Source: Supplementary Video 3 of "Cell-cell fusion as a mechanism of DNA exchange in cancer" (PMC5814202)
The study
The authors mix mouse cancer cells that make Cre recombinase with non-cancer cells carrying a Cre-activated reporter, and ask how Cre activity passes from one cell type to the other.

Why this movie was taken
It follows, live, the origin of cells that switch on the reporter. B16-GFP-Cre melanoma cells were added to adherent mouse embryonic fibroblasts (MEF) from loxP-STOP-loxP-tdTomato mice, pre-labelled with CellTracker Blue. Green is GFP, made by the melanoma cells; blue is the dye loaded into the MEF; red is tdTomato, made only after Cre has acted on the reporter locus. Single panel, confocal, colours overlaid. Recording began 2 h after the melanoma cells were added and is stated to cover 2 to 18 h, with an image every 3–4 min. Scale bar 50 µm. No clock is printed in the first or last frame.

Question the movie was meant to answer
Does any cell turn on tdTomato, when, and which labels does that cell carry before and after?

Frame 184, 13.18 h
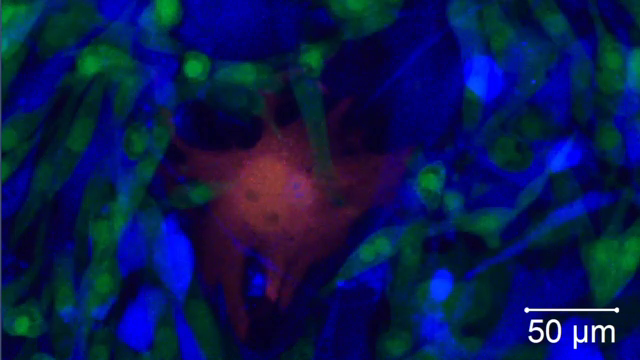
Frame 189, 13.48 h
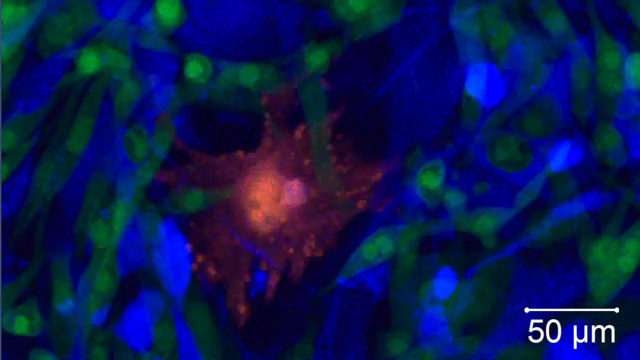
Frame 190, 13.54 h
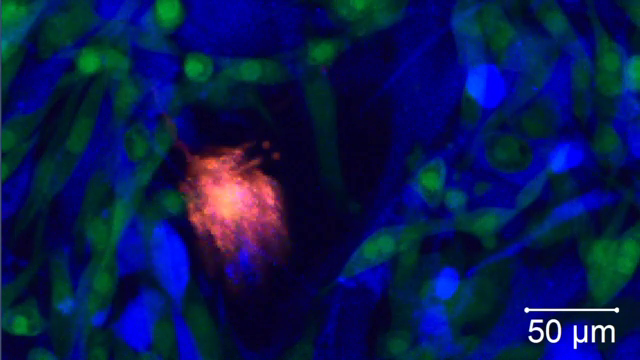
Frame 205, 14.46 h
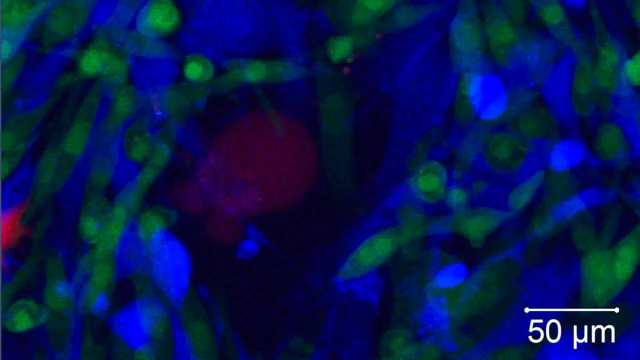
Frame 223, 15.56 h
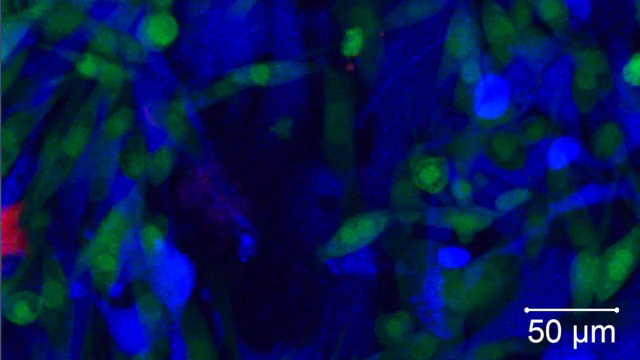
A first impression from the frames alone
Shed reporter-filled bodies outlive the lysed cell beside a melanoma cell. Blebs shed at collapse contain tdTomato and some look GFP-positive at 13.48-13.85 h. A few small tdTomato bodies sit next to a GFP cell above the gap from about 14.46 h and remain at 16.60 h, long after the parent leaked its soluble protein; they are gone by 17.08 h. Keeping soluble reporter that long suggests resealed vesicles or bodies taken up by a neighbour. Their later appearance without visible GFP would suit acidification after uptake. If they also hold Cre, a dying hybrid could pass Cre or reporter to other cells, a secondary route the background does not mention.

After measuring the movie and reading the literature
One early-severed cell fragment outlasts death-time blebs
When one fused, red-marked cell died, the beads it threw off while collapsing were gone by the time it burst, whereas a small piece that had come off one of its arms hours earlier appeared to stay red for hours more.

What cannot be tested comes first: this is a single confocal plane of one dying cell, with no membrane, death or lysosome marker and no Cre assay. Sealing, rupture, uptake and Cre transfer are therefore inferences.

The red bodies are real. The parent, a large hybrid with GFP, CellTracker Blue and later tdTomato, collapses between frames 189 and 190 and bursts between 203 and 204. Body A, beside the small GFP cell, lasts 47 frames longer.

Its origin is not the one proposed. At frame 105 A is the end of the parent's upper-right process; at 120 a thin neck joins it; by 130 it is separate. It then sits apart for about 60 frames while the parent is still spread. At collapse it shifts 14 px and dims, so identity across that step is a best match. Only A, 1 of 4 persisting bodies, was traced this way. B and C have faint counterparts before collapse, and an upper-left fibre piece separated only afterwards.

Beads made at collapse fared differently. Of 8 lying apart from the parent at frame 198, none remained at 206. Five held their peak and vanished in one frame, last seen at 200, 201, 202, 204 and 204. Of the other three, one faded, one flickered against the parent and one was faint; further beads went earlier. Rupture near the time of the parent's lysis is the best reading, but drift out of focus is possible and no release cloud was seen.

Against a simple sealed fragment, A's integrated red rose after collapse and later fell by about a third. Uptake is not shown: A and B stay outside the GFP cell as it moves, and dim only when it covers them at frames 245-253. Acidification is not needed, since the process already had little green in life. No neighbour away from the left edge turned red.

The file is very probably Supplementary Video 4 (18-40 h), so the supplied hours are doubtful. The paper reports the death; the passages and Figures 2 and 3 do not describe the fragments. The nearest opened work shows apoptotic bodies lysing within hours and migrasomes that last, rupture or are engulfed. What is left is a contrast within one cell, seen once: an ordinary process remnant outliving death-time beads. It corrects the first reading more than it adds a new route of transfer.

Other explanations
1. Collapse blebs that resealed and persisted (the first reader): not supported for A, and 0 of 8 separate collapse beads persist. It remains possible for B and C, which have only faint counterparts before collapse, and for the fibre piece in a broad sense. About 0.1 for A, 0.35 for B and C.
2. Uptake and acidification from about 14.5 h: A and B lie outside the GFP cell's outline and stay as it moves (frames 228-243). About 0.1. Late uptake as the cell covers them at frames 245-253: about 0.3; red dims as the cell arrives, which rupture, displacement out of focus or degradation would also give. The haze below A (mean red 3.6-5.4 over frames 245-252, 3.8-4.5 after) shows no burst.
3. Insoluble debris stuck to the dish: A's slow fading and small movement allow it, and residue of the lysed parent keeps faint red. A's rounding and its origin in a living process argue against. About 0.25.
4. Beads drifted out of focus rather than rupturing: single plane, culture disturbed by collapse, (349,92) moved before loss. About 0.3; clustering with the burst argues against.
5. Autofluorescent dots: seen elsewhere, but A was traced to a reporter-positive process.
6. Transfer of Cre or reporter to a neighbour: no newly red cell away from the left edge by frame 263. The remaining time is too short to exclude it. The red cell at the left edge enters near the time of collapse.

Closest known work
Nearest opened: PMC12401683 (passages). Apoptotic bodies start intact, last about 3-6 h in culture, and lyse under NINJ1 control. Same: bodies from a dying cell later lose content. Differs: macrophage bodies, not timed against the rupture of their own parent; no fragment shed before death.
PMC9023195 (opened, passages): migrasomes detach from broken retraction fibres, carry cytosol, can last long, and are engulfed or rupture. Same: A's origin and possible fates. Differs: marker-defined, no parent death.
PMC5814202 (source, opened): reports the death, not the fragments in the passages read.
Not opened, search openings only: PMC4490561 (beaded protrusions shear off as apoptotic bodies), PMC2360754 (DNA transfer through uptake of apoptotic bodies), PMC11042361 (tumour-cell fragments internalised by other cells).
Left as new: only the side-by-side contrast in one dying hybrid between a fragment cut off beforehand and beads shed at death.

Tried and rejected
Repeated frames, splices or display jumps: none found. Acidification as the cause of low GFP: not needed, but not cleanly excluded, since green is weak and contaminated. Neighbour conversion: not seen. Repeat of death in other movies: none in the frames viewed. A rule that early separation alone decides survival: rejected, because the upper-left fibre piece separated after collapse. Strict synchrony of all beads with the burst: rejected, because some were lost earlier. No direct literature match for fragments outliving a dying hybrid.

